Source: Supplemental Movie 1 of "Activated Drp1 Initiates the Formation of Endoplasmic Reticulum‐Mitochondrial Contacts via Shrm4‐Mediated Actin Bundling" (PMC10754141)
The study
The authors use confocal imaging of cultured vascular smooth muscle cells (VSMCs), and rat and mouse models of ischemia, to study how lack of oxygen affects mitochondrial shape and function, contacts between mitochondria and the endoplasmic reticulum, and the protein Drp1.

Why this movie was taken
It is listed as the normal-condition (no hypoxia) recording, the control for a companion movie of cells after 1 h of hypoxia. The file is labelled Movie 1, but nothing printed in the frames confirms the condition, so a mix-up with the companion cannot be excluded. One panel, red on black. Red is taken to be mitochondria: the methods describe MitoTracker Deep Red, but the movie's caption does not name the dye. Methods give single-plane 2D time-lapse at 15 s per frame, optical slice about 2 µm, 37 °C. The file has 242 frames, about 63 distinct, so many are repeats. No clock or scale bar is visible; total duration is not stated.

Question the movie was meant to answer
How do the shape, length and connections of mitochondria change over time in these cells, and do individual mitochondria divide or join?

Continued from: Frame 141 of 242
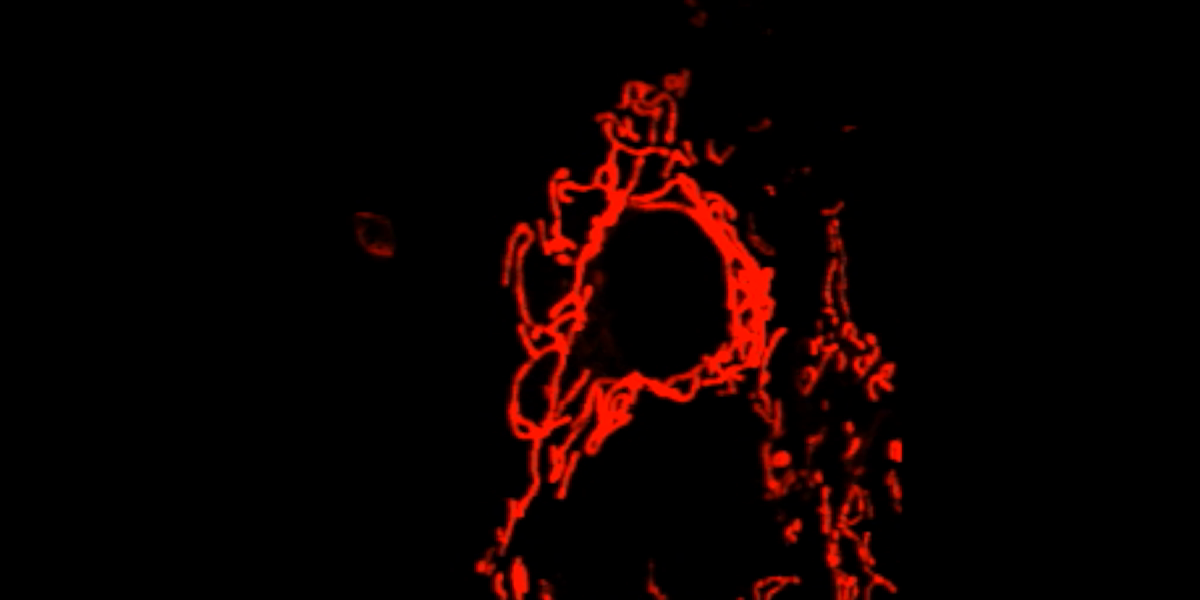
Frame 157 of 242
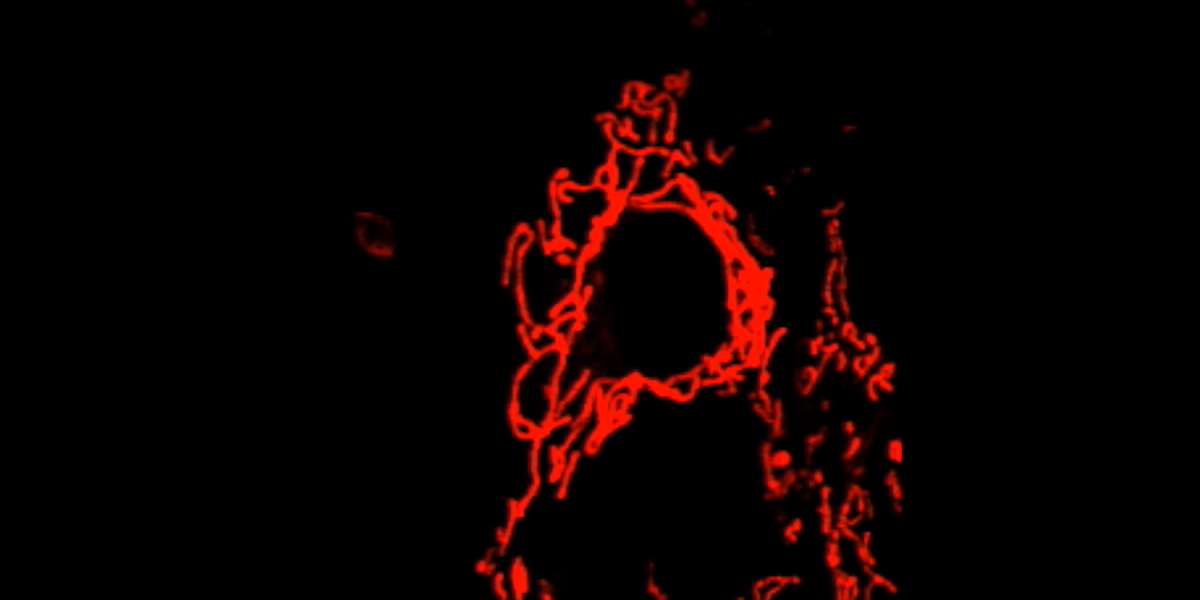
The mitochondria show no change over this interval: the reconnected arm above the large loop, the strand touching the cross-strand above the nucleus, the open hook across the nucleus and the faint out-of-focus haze at the nuclear edge all keep their shape and place. As in the earlier still stretches, this is most likely one exposure repeated, so probably little or no time has passed for the cell.

The newest candidates therefore remain untested. The strand meeting the cross-strand needs to move with it before fusion is favoured over touching. The compact piece left where the bridge to the nuclear-edge strand thinned still stands apart, but only ends that move independently would favour a Drp1 cut over a stretch tilted out of the slice. The cell's mostly tubular organisation is unchanged, and the stillness says nothing about its rates of division or joining.

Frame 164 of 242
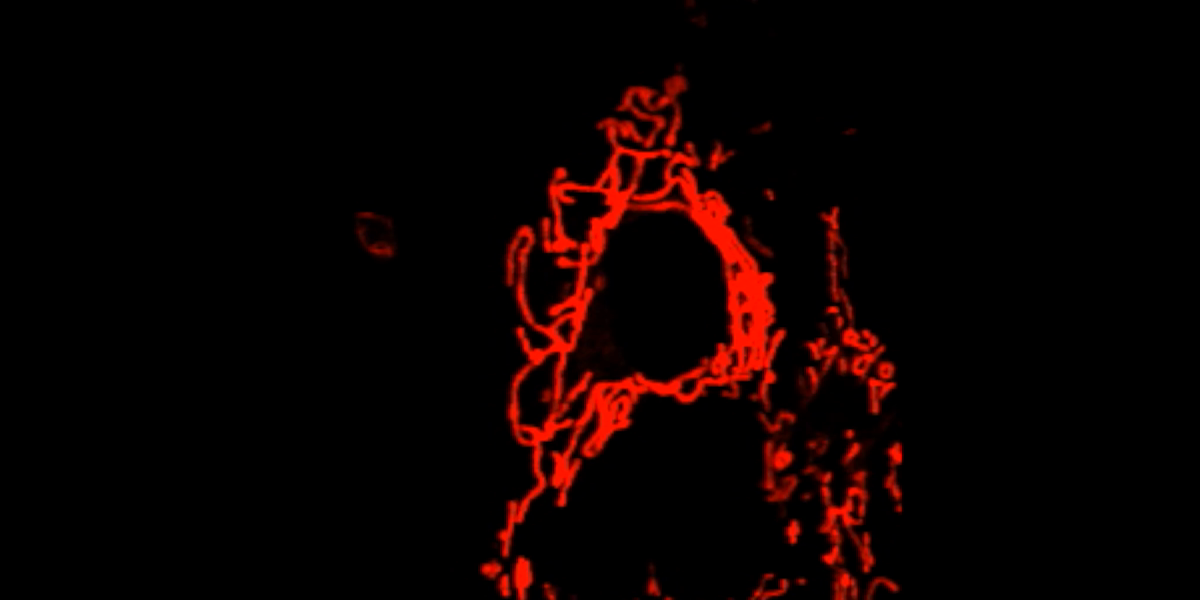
The cell's mitochondria are moving again in a distinct exposure, exchanging contacts within a still mostly tubular network. Above the nucleus, the former free hook keeps its end-to-side contact with the cross-strand through this movement, which favours a real connection without proving fusion. Beside it, a second strand that had hung from the cross-strand now meets the nuclear-edge strand below while its upper link thins, so it may be changing partners.

The compact piece now meets the nuclear-edge strand, so the bridge loss was more likely movement or tilting than a lasting Drp1 cut. The nuclear-edge strand's upper end projects beside the thick bundle it seemed to continue into, suggesting overlap. Facing the neighbouring cells, a hooked piece separates from the thread's upper part, another possible cut. Below the large loop, the descending thread kinks while its partner lies alongside, still touching.

At the network's tip, a small ring blurs into a dim spot, so that region is probably leaving the slice. No division or joining is established.

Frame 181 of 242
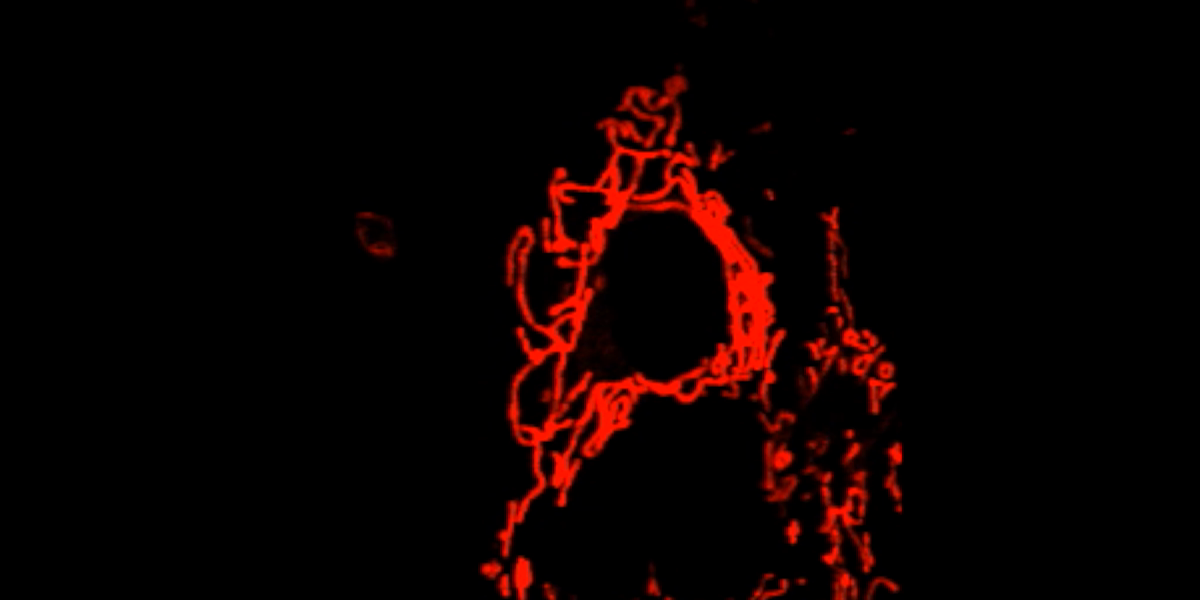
The mitochondria show no change over this interval: the end-to-side contact on the cross-strand above the nucleus, the compact piece touching the nuclear-edge strand, the kinked thread below the large loop and even the faint haze at the nuclear edge all keep their shape and place. As in the earlier still stretches, this is most likely one exposure repeated, with little or no time passing for the cell.

The contact on the cross-strand therefore gains no further support as fusion beyond having survived one movement, because touching tubules and fused ones look alike until they move. The same holds for the neighbouring strand that seems to be leaving the cross-strand for the nuclear edge, and for the compact piece, whose renewed contact has not yet been shown to last. The cell's mostly tubular organisation stands as before, and the stillness says nothing about how often its mitochondria divide or join.

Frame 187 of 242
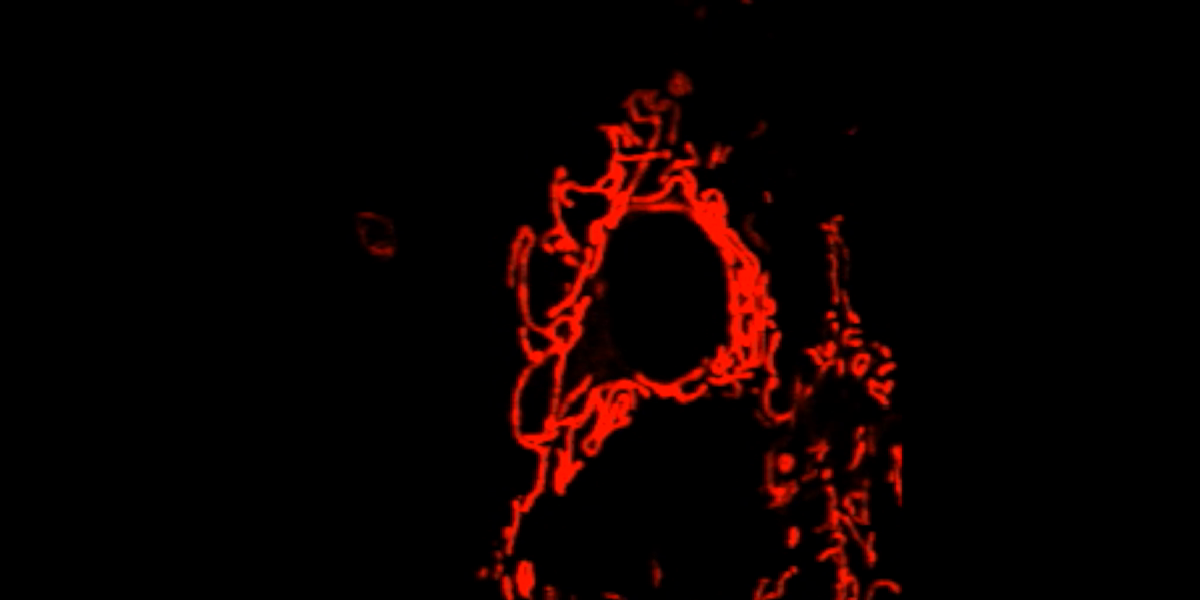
The mitochondria are moving again in a distinct exposure, and the thread facing the neighbouring cells regains a piece. Its upper part and the hooked piece that had just separated form one smooth J-shaped tubule, as they were linked one exposure earlier still. Fusion by mitofusins and OPA1 would explain this, but so would one tubule tilting out of the slice and back. The older gap below, toward the stretch beside the ring, stays wide open, so the fission reading there is not weakened.

Above the nucleus, the strand that had been changing partners loses the cross-strand, which now ends freely beyond the other, end-to-side contact. That second contact has persisted through another movement and is the strongest joining candidate. The nuclear-edge strand curves to a free end beside the branch, suggesting overlap there. In the neighbouring cell, one ring opens into a C and another is replaced by a curved rod, fitting uncurling or tilting. The arch at the network's tip dims further, while the perinuclear network remains mostly tubular.

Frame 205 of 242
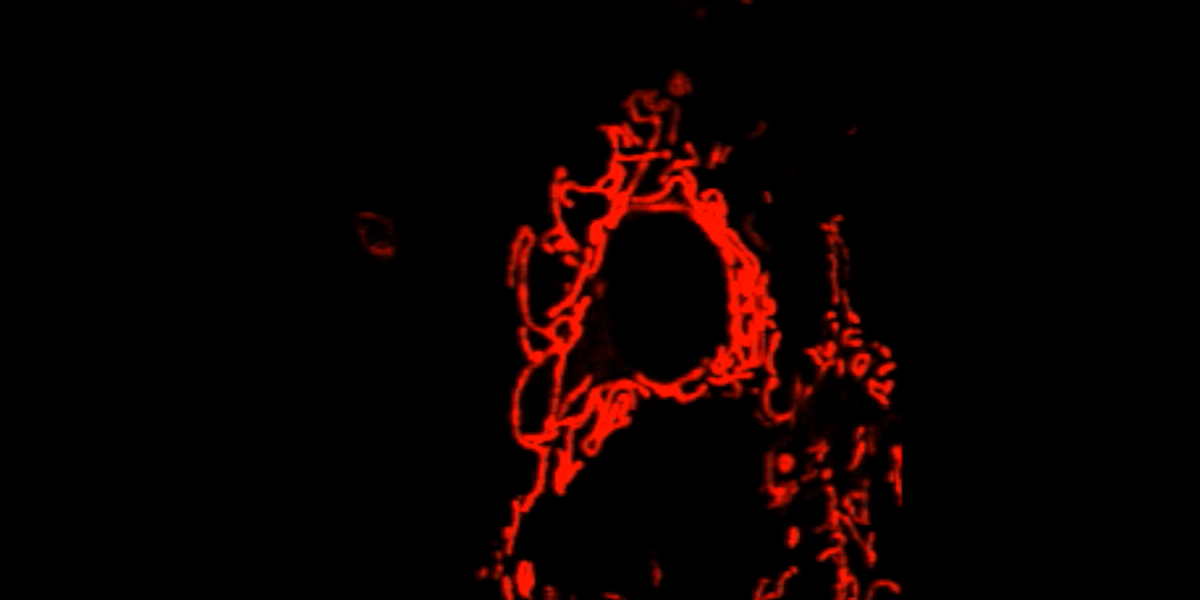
The mitochondria show no change over this interval: the J-shaped tubule facing the neighbouring cells, the free end of the nuclear-edge strand beside the branch, the freely ending cross-strand above the nucleus and even the faint haze at the nuclear edge all keep their shape and place. As in the earlier still stretches, this is most likely one exposure repeated, so probably little or no time has passed for the cell.

The J-shaped tubule therefore remains only a joining candidate. If mitofusins and OPA1 had fused its parts, it should bend and slide as one piece in the next distinct exposure; if the parts merely lined up within the slice, they could separate again. The end-to-side contact on the cross-strand likewise gains nothing from the repeat, and the opened ring in the neighbouring cell cannot yet be called lastingly uncurled. The central cell's mostly tubular organisation stands, and the stillness says nothing about its rates of fission or fusion.

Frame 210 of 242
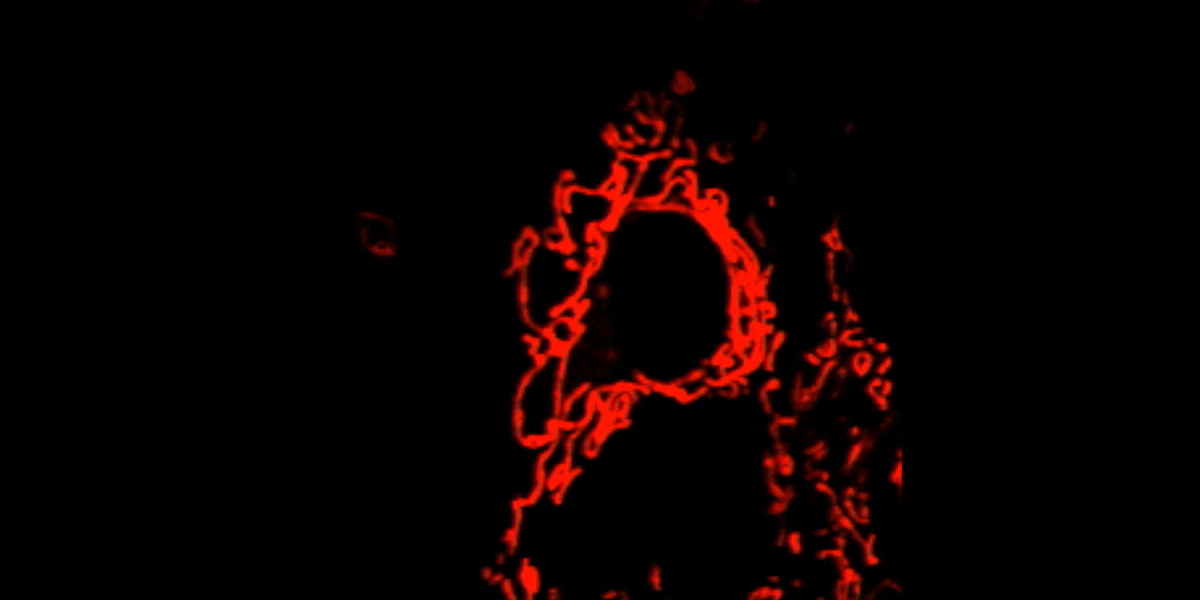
The mitochondria move again in a distinct exposure, and the J-shaped tubule facing the neighbouring cells fails its test as a lasting fusion. The hooked piece parts from it again, and its thickened upper end now also separates from the rod at the nuclear bundle, while the lower part lines up faintly with the strand and spot below. Drp1 cutting soon after fusion would fit, but pieces that briefly aligned, or tubules tilting out of the slice, explain it as well.

The network's tip dims abruptly and its arch and curls break into faint pieces and spots. The perinuclear tubules fade much less, so the tip is probably leaving the slice, and these breaks are weak evidence of fission.

Above the nucleus, the end-to-side contact on the cross-strand survives once more. Below the large loop, the descending thread seems to start beside the neighbouring junction instead of the loop's base, so its earlier continuity may have been overlap. The solid body near the lower tubule shows a folded interior, favouring curled tubules over swelling.

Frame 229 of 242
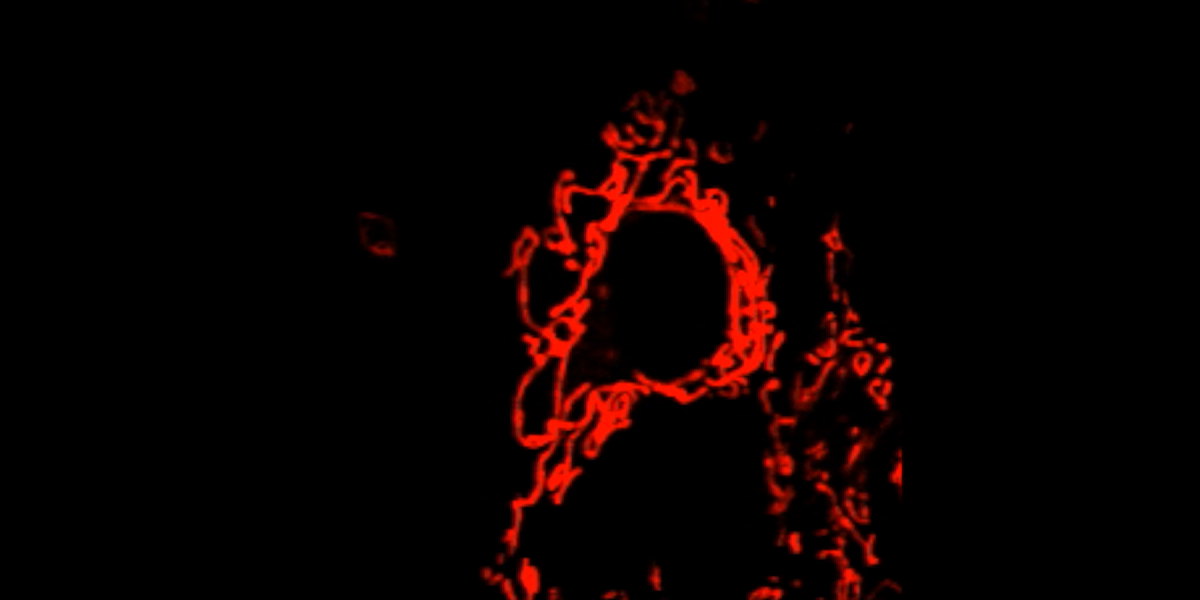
The mitochondria show no change over this interval: the separated upper rod and hooked piece facing the neighbouring cells, the opened strands flanking the nucleus, the long side thread meeting its branch and even the faint haze at the nuclear edge all keep their shape and place. As in the earlier still stretches, this is most likely one exposure repeated, so probably little or no time has passed for the cell.

The separation of the J-shaped tubule therefore gains no support as a Drp1 cut, because its ends have had no chance to move apart or realign. Nor can the descending thread below the large loop yet be assigned to the neighbouring junction rather than to the loop's base. The central cell's mitochondria remain mostly long tubules, and the stillness says nothing about their rates of fission or fusion.

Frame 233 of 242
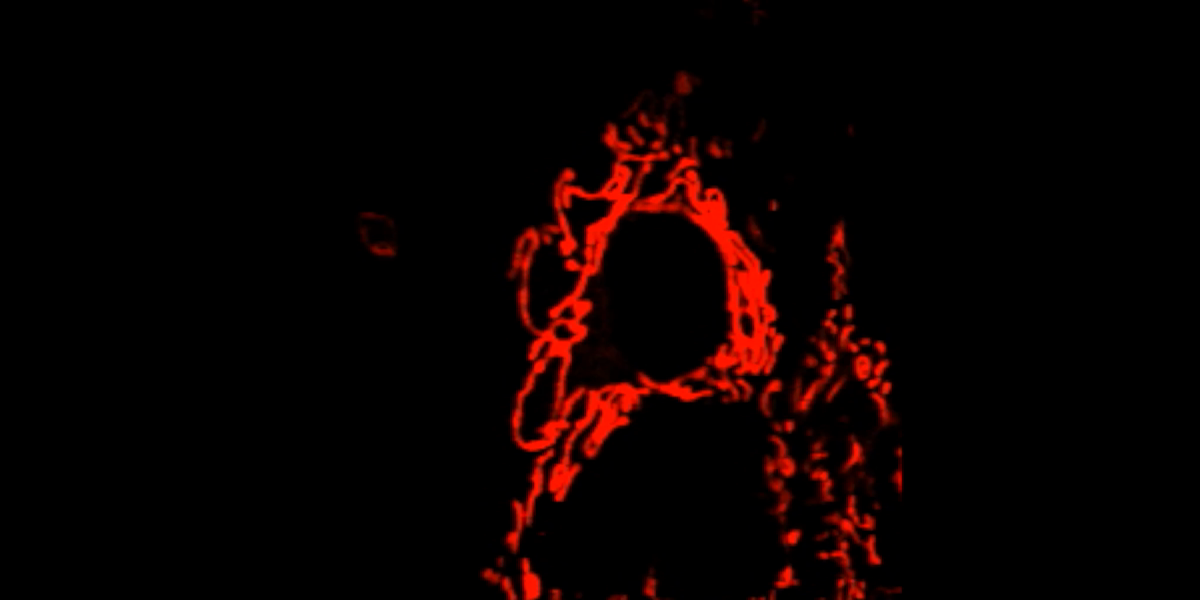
The cell's mitochondria are moving again in a distinct exposure, and the thread below the large loop changes how it meets its neighbours. The sideways step that linked it to its partner is gone; its end now lies along the partner's side, still touching, while the partner's own tip projects freely. Such a meeting point, shifting along the tubule, suggests sliding contact, although a branch that slides would look similar. The thread's upper end also thins beside the loop's base.

Facing the neighbouring cells, the hooked piece stays apart from the rod at the nuclear bundle, supporting separate mitochondria there. The strand below breaks into spots and a curved rod, undoing the recent alignment.

In the neighbouring cell, one angular ring gives way to short pieces, and the already broken tip of the central network fades further. Tilting or a small shift of the slice could account for many of these gaps. The end-to-side contact on the cross-strand above the nucleus still holds, and long tubules still predominate around the nucleus.

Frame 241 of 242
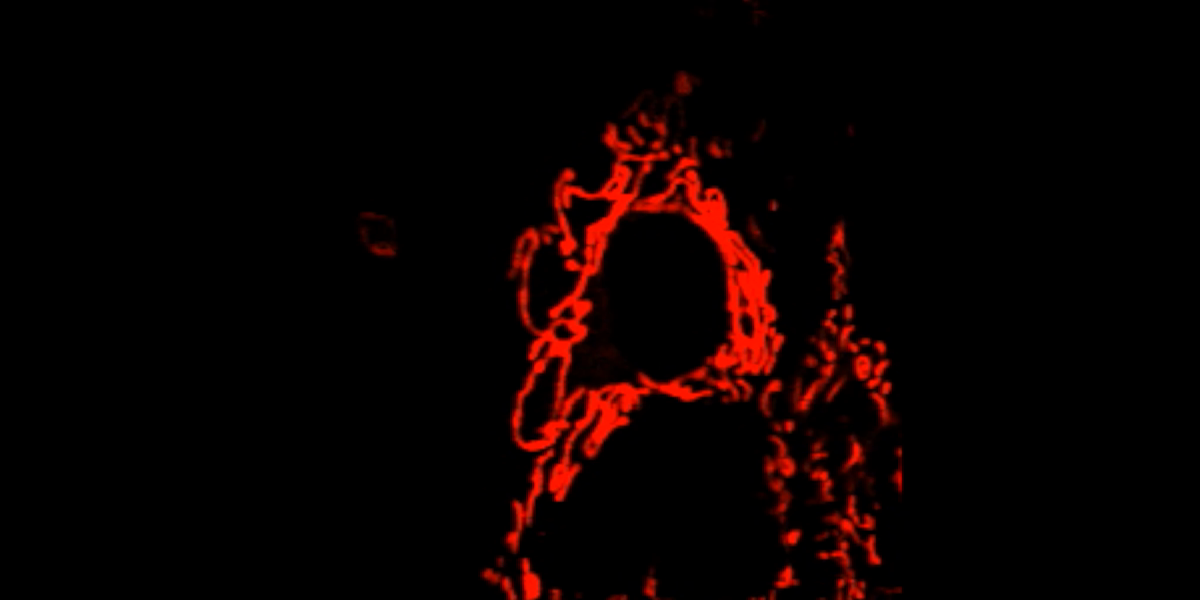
The mitochondria show no change over this interval: the strands around the nucleus, the thread lying along its partner below the large loop, the faint pieces at the network's tip and the haze at the nuclear edge all keep their shape and place. This is most likely one exposure repeated, so the latest gaps, including those in the neighbouring cell, cannot be tested as Drp1 cuts or as tubules leaving the slice.

With the recording almost over, the central cell has kept mostly long tubules around its nucleus, while mitochondria farther out and in the neighbouring cell have become shorter pieces. Several contacts reversed, but not all: the gap in the thread facing the neighbouring cells and the break in the arch at the tip never closed again, and the end-to-side contact on the cross-strand, once made, lasted. These are the best division and joining candidates, none proven in one thin slice. The network is neither static nor wholly fragmented, which neither confirms oxygenation nor measures fission and fusion rates.

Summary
Mitochondria form tubules that motors move, fusion joins and Drp1-driven fission cuts. In this vascular smooth muscle cell, presumed to be the oxygenated control, smooth threads surround the nucleus and spread outward at frame 1. At frame 49 the thread facing the neighbouring cells thins to a faint link, and by frame 95 it has parted. At frame 72 the arch at the network's tip breaks. At frame 141 a free strand above the nucleus meets the cross-strand and stays there. A J-shaped tubule at frame 187 is apart again by 210, when the tip also fades abruptly. At frame 241 the perinuclear bundles and the large side loop persist, but the tip, the neighbour-facing thread and the neighbouring cell's mitochondria are mostly short pieces. The file holds only 11 distinct exposures (starting at frames 1, 25, 49, 72, 95, 118, 141, 164, 187, 210 and 233), each held still for about 23 frames except the shorter last one. If they are consecutive images 15 s apart, as in the methods, the whole movie covers about 2.5 minutes; the frames do not confirm the interval.

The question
The movie answers partly. Shape clearly changes: tubules bend, curl, slide and straighten, and some rings open (frames 141 and 187). Apparent length holds around the nucleus, where free ends per tubule length stay level until about frame 164 and then rise, and falls farther out. In the neighbouring cell the number of separate pieces rises from 13 at frame 1 to 27 at frame 187 while the signal there stays level, so dimming does not explain it. The best division candidates are the gap in the neighbour-facing thread (from 49) and the arch break (from 72): both widen and never close. The best joining candidate is the end-to-side contact on the cross-strand, kept in all five exposures from 141. The thread below the large loop and its partner touch throughout, but their meeting point shifts, so they may only slide. Other contacts reverse: the side thread weakens at 49 and recovers by 72, and the J-shaped joining does not last. Reversal does not rule out real events, since in HeLa cells and mouse fibroblasts fusion is often followed quickly by fission (PMC3359327). No division or joining is proven in one thin slice, and sparse exposures prevent rate measurements. The frames do not confirm the oxygen condition. The companion recording listed as 1 h hypoxia starts less connected and gains more pieces (41 to 67, against 40 to 48 here by the same count), which fits the labels but is one field each.

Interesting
1. Even this listed control becomes more fragmented within 11 exposures, mainly away from the nucleus. In the neighbouring cell this could be real fission, light stress or tubules tilting; in fibroblasts, laser exposure of some red mitochondrial dyes itself reshapes mitochondria (PMC11853634). At the tip, signal falls to a third while the perinuclear region loses about 15%, so leaving the slice probably explains much of the breakup there; saturated perinuclear signal may hide some bleaching. I am confident of the appearance, not the cause. Test with z-stacks, reduced light, a membrane-potential dye and Drp1 inhibition.

2. Mitochondria stay more densely bundled on the nuclear flank facing the neighbouring cells than on the opposite flank (about 60% against 49% of equal areas at frame 1, and 49% against 40% at the end). Microtubule organisation or tethering to the endoplasmic reticulum may hold them there. The asymmetry is modest but steady in this slice; the mechanism is a guess. Test by labelling microtubules and reticulum, and by depolymerising microtubules.

3. Contacts behave differently above the nucleus: one strand meets the cross-strand at 141 and stays, while its neighbour leaves the cross-strand by 187 after meeting the nuclear edge at 164. One may be fused and the other only touching. Their persistence is clear, but membrane continuity is not. Test with fast volumetric imaging and local photoactivation of a matrix protein, whose spread would show whether the lumen is shared.

